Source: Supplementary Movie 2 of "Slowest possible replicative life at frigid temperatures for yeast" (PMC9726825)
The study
The authors keep budding yeast (Saccharomyces cerevisiae, haploid laboratory strain W303 background) at fixed low temperatures in minimal medium with 2% glucose. They follow individual cells for weeks and ask how reactive oxygen species, the antioxidant glutathione and gene-expression speed affect them.

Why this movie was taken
It is one of the single-cell time-lapse examples used to classify what individual cells do at 5 °C. The cells come from a high-density culture (initially about 6,250 cells per ml) incubated at 5 °C for 14 days before imaging began. They sit on a concanavalin A-treated glass-bottom plate and were imaged about once a day for several weeks on a wide-field microscope; the plate was carried on ice for each imaging session. Single greyscale panel that appears to be brightfield, with no fluorescent marker visible. The printed label gives the day, from Day 14 to Day 30, over 14 frames, so some days are not shown. Scale bar 3 µm. The exact strain is not stated for this movie; it is probably wild type.

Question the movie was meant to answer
What happens to an individual yeast cell over about two weeks at 5 °C?

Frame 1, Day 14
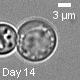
The subject is a single haploid budding yeast cell held at 5 °C, where every growth reaction is slowed: transcription, translation, membrane trafficking and wall building. In warm glucose medium such a cell grows through G1 to a critical size, passes Start, and buds within a couple of hours. A rigid glucan-mannoprotein wall holds in its turgor, and an acidic vacuole stores ions, amino acids and waste. In the cold, reactive oxygen species can accumulate and glutathione buffers them; the experiment asks whether, over weeks, a cell still divides, merely survives, or dies.

After 14 days the central cell is intact but unbudded, with a smooth, round, continuous edge. It measures nearly 9 µm across, against roughly 4–6 µm typical of haploid cells in warm culture, so it has probably kept gaining volume without dividing. A vacuole seems to fill most of it, pressing the cytoplasm into a thicker cap on one side and a thin rim elsewhere; the refractile granules in that rim are possibly lipid droplets. The neighbour touching it is smaller, with coarse, high-contrast inclusions, and so in a different internal state, though focal height may exaggerate this. Brightfield alone cannot show whether either cell is metabolically active; coming days must reveal that.

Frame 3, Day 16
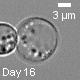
The cell still has not entered division: no bud interrupts its edge by Day 16. Instead it appears to have swollen a little further, to about 9.6 µm, against 9.0 µm on Day 14 and 9.3 µm on Day 15. The edge looks alike on Days 15 and 16, so focus explains that small step less easily than the first. If real, volume gain is continuing without division, through continued growth or water uptake.

Inside, the vacuole, probably the large clear region, now lies against the side away from the neighbour, while granular cytoplasm collects toward the neighbour and along the lower flank. The thicker cap has changed sides since Day 14, so contents can move or the whole cell has turned; passive diffusion could suffice, so this is not proof of metabolism.

The cell's edge has paled since Day 14, but it did so within one day, by Day 15, and the neighbour's interior has lost contrast too. A shared, abrupt change of this kind fits focus better than a cytoplasm becoming dilute, and the outline remains closed, with no visible rupture.

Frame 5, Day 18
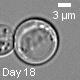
The cell remains an intact, undivided compartment on Day 18, and its outline is still round with no bud. It measures about 10.6 µm across, against 9.6 µm on Days 16 and 17, but the changed focus thickens and reverses the edge contrast, so part of this apparent one-day jump is probably optical and I would not count all of it as growth.

This view resolves the interior better: a curved boundary, probably the vacuole membrane, encloses a large rounded compartment, with cytoplasm squeezed into a crescent toward the neighbour. Such a boundary suggests that the vacuole has not collapsed. Granules lay along the lower flank through Day 17 but now sit mainly on the opposite upper flank, either because the contents redistributed, the cell rolled, or another depth is in view.

The cell has therefore persisted without dividing, with no visible lysis, though whether it is metabolically active is still unknown.

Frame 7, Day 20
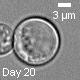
The cell is still enlarging without dividing. It now measures about 11.1 µm across, against 10.6 µm on Day 18 and 10.9 µm on Day 19, and because the edge contrast is similar on Days 18 and 20, focus explains this gain less easily than the earlier ones. The gain is about an eighth in volume, so the wall must have yielded or been remodelled under turgor while the cell added material or water. No bud has formed, so size is probably not what limits division; cell-cycle entry or bud construction may be blocked instead.

The large clear compartment, probably the vacuole, now sits against the side away from the neighbour. Granules that lay on the far upper flank on Day 18 were scattered around the rim on Day 19, and now lie mainly toward the neighbour and along the lower flank. The contents therefore seem not to be locked in place, although diffusion, rolling or a changed focal depth could account for this. The dark body over the clear region on Day 19 is gone, so it was probably a mobile or out-of-plane granule.

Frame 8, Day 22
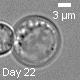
The cell is still a single, unbudded compartment on Day 22, and its contents have rearranged again. A large, smoothly bounded clear region, probably the vacuole, fills the centre and lower part of the cell. Refractile granules, possibly lipid droplets, form an arc from the neighbour contact over the upper flank, whereas on Day 20 they lay mainly toward the neighbour and along the lower flank. Confinement of most granules to this rim suggests that the vacuole membrane still separates the two spaces, so general internal breakdown is unlikely, though this does not prove active metabolism.

The outline spans about 11.1 µm, the same as on Day 20, but its edge has faded while the neighbour's has sharpened. That reciprocal change points to focus, so the pale edge is not evidence of lysis and the flat reading is not evidence that swelling has stopped. Set against Days 16 and 17, when the edge was similarly pale and the cell measured 9.6 µm, the cell has clearly enlarged. The pale band inside the outline could be a cytoplasmic rim or a focus fringe; it does not establish that the membrane has pulled away from the wall.

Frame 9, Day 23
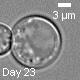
The cell remains intact and undivided on Day 23, and it is still swelling. It now spans about 12 µm, against 11.1 µm on Day 20, the last day with a comparably clear edge, which is roughly a quarter more volume in three days if the cell is spherical. The wall's sharper outline is continuous and still shows no bud. The recovered edge contrast supports the earlier reading that the pale edge was a focus effect, not lysis. Since Day 20 the far side has moved outward by about 0.3 µm, whereas the contact with the neighbour has shifted about 0.6 µm toward it, and the neighbour has shifted too. Expansion of the turgid large cell is probably pushing it, though a slight tilt or alignment change could add to this.

The large clear compartment, probably the vacuole, now reaches the far upper side. The upper arc of granules is mostly gone; granular cytoplasm lies toward the neighbour and along the lower flank, much as on Day 20. Such a return fits rolling or passive drift of mobile contents as well as active transport, so the cell's metabolic state remains unresolved.

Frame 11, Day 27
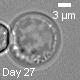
The cell stays whole and unbudded through Day 27 and is still enlarging slowly. On Day 26 a smooth boundary, probably the vacuole membrane, separates a large clear compartment from granular cytoplasm beside the neighbour. By Day 27 that boundary is no longer evident: the centre is mottled, bright granules line a rim about 1 µm inside the faint outer edge, and fine granules cluster along the lower flank.

The vacuole could have changed shape, or the protoplast could have pulled away from the wall as turgor fell. However, the pale edge and inner band resemble the reversible Day 22 view, the centre is no more mottled than it was then, and the neighbour's appearance has changed too. A different focal depth is therefore the likelier explanation, and the wall still looks closed, so this is not lysis.

The cell measures about 12.15 µm on Day 26, slightly above Day 23, and about 11.8 µm on Day 27, where the pale edge makes it read small. Against the equally pale Day 22 view, 11.1 µm, it has gained about a fifth in volume, so swelling has continued.

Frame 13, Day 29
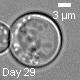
The cell still holds together as one closed, unbudded compartment, and the case against a collapsing protoplast is now stronger. Its edge regains contrast on Day 28 and is sharp and continuous by Day 29, with cell contents reaching close to the wall, so the inner rim on Day 27 was probably a focus effect. A rounded, smooth outline fits retained turgor, though the wall could keep that shape for a while in a dying cell.

The interior does not show the single clear compartment of Day 26. The far side is relatively clear, probably vacuole, but no single smooth boundary encloses it, and mottled material extends into the centre. The vacuole may have become lobed or fragmented, or cytoplasm may overlie it; similar mottling on Days 14 to 19 argues against reading it as late breakdown. Granules on the far rim on Day 28 are gone by Day 29, when most lie in an arc from the upper flank past the neighbour to the lower flank, so contents still shift, perhaps only passively.

The diameter is about 12.5 µm, against 12.15 µm on Day 26 with a comparably clear edge, or about a tenth more volume. Enlargement without division therefore continues, though more slowly than around Day 20.

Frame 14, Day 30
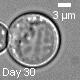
The cell ends the movie as one intact, unbudded compartment, neither divided nor burst. Its diameter is about 12.6 µm, only about 0.1 µm above Day 29, too small a step to establish growth in a single day, although it continues the rise from 12.15 µm on Day 26. The cell and its neighbour have shifted together since Day 29, so that movement is not growth.

Its contents have moved again. The granules on the lower flank have largely gone, and refractile bodies now cluster under the upper wall, with mottled cytoplasm remaining toward the neighbour. The lower and far parts look clearer, probably vacuole, but faint bands cross them and no single boundary encloses them. A lobed vacuole or overlying cytoplasm could explain this, though image compression may exaggerate bands this straight, and cell rolling or focal depth could explain the redistribution.

From Day 14 the diameter has grown by about a third to two-fifths, depending on how much of the first days' gain was focus, which means roughly 2.4- to 2.8-fold in volume if the cell is spherical. That fits growth or water uptake uncoupled from division, probably a prolonged G1 block, although brightfield cannot confirm cell-cycle stage, viability or a role for reactive oxygen species.

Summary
A yeast cell enlarges when turgor stretches a wall that is being remodelled, and divides only if it also passes Start and builds a bud. Over this movie the cell enlarged but did not divide. It was 9.0 µm across on Day 14, 10.6 µm on Day 18, 11.1 µm on Day 20, 12.0 µm on Day 23 and 12.6 µm on Day 30. If it is spherical, its volume rose about 2.4- to 2.8-fold, the range reflecting how focus shifts the apparent edge. Comparing only days with a clear edge, it went from about 630 to 1,060 fL between Days 18 and 30, averaging roughly 35 fL per day. The gain was slower after Day 23 but did not stop.

A large clear compartment, probably the vacuole, was smoothly bounded on Days 18, 22 and 26. From Day 27 no single enclosing boundary was evident and the interior looked mottled, but it had been at least as mottled on Days 14 to 19. Refractile granules, possibly lipid droplets, changed position repeatedly. The Day 27 inner rim did not persist, so it was probably focus rather than a shrinking protoplast. The wall stayed closed throughout.

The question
Over sixteen days at 5 °C this cell neither budded nor burst; it remained one closed compartment and slowly swelled. The movie answers the question partly. Days 18, 20, 26, 29 and 30 show the outcome best, because the edge is distinct and unbudded while the diameter rises; the paler Days 16, 22 and 27 show the same rise among themselves, from 9.6 to 11.1 to 11.8 µm. I would class the cell as enlarging without dividing. In the study's Supplementary Movie 1 a cell about 12.5 µm across swells, then bursts by Day 17, leaving debris and a shrunken remnant; nothing like that happens here, although this cell reaches the same size, so size alone does not set when a cell bursts. A G1 block is probable but unproven, since nuclear and DNA state are invisible; the cell in Supplementary Movie 4, which also enlarges without dividing at 5 °C, is described by the authors as remaining in G1. Brightfield also cannot separate biosynthetic growth from water uptake, confirm viability on Day 30, or implicate reactive oxygen species. One cell cannot show how common this fate is.

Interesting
The contact face, rounded on Days 14 to 17, is nearly straight from about Day 20, and it has moved about 2 µm toward the neighbour. The neighbour's centre moves about as far while its size hardly changes, so the enlarging cell has mostly pushed it aside and only slightly flattened it. A straight face does not suggest a much softer neighbour, which should be indented. Confidence is moderate, because the neighbour is partly out of view and focus and drift contribute. Focal stacks with a wall stain, plus atomic force measurements of stiffness, would test this.

The vacuole's smooth boundary, clear on Day 26, is not seen on Days 27–30. The vacuole may be fragmenting or folding. In other work yeast vacuoles fragment when water is scarce and swell and fuse when it is plentiful (PMC9282455), so fragmentation would be unexpected in a cell that is simply taking up water. Confidence is low, because mottling was also present early, overlying cytoplasm could look similar, and compression may sharpen the Day 30 bands. Vph1-GFP with a vacuolar pH sensor, imaged in depth, would distinguish these.

Volume rises about 2.4- to 2.8-fold without a bud. In budding yeast held in G1 at high temperature, cells that reached about 600 fL later entered and completed the cell cycle late, and protein and RNA did not keep pace with volume (PMC6386581). This cell passes that volume by about Day 18, though much of it may be vacuole. Confidence is good for enlargement and low for dilution. Quantitative phase imaging of dry mass, Whi5 and DNA markers, and rewarming to test recovery would address it.

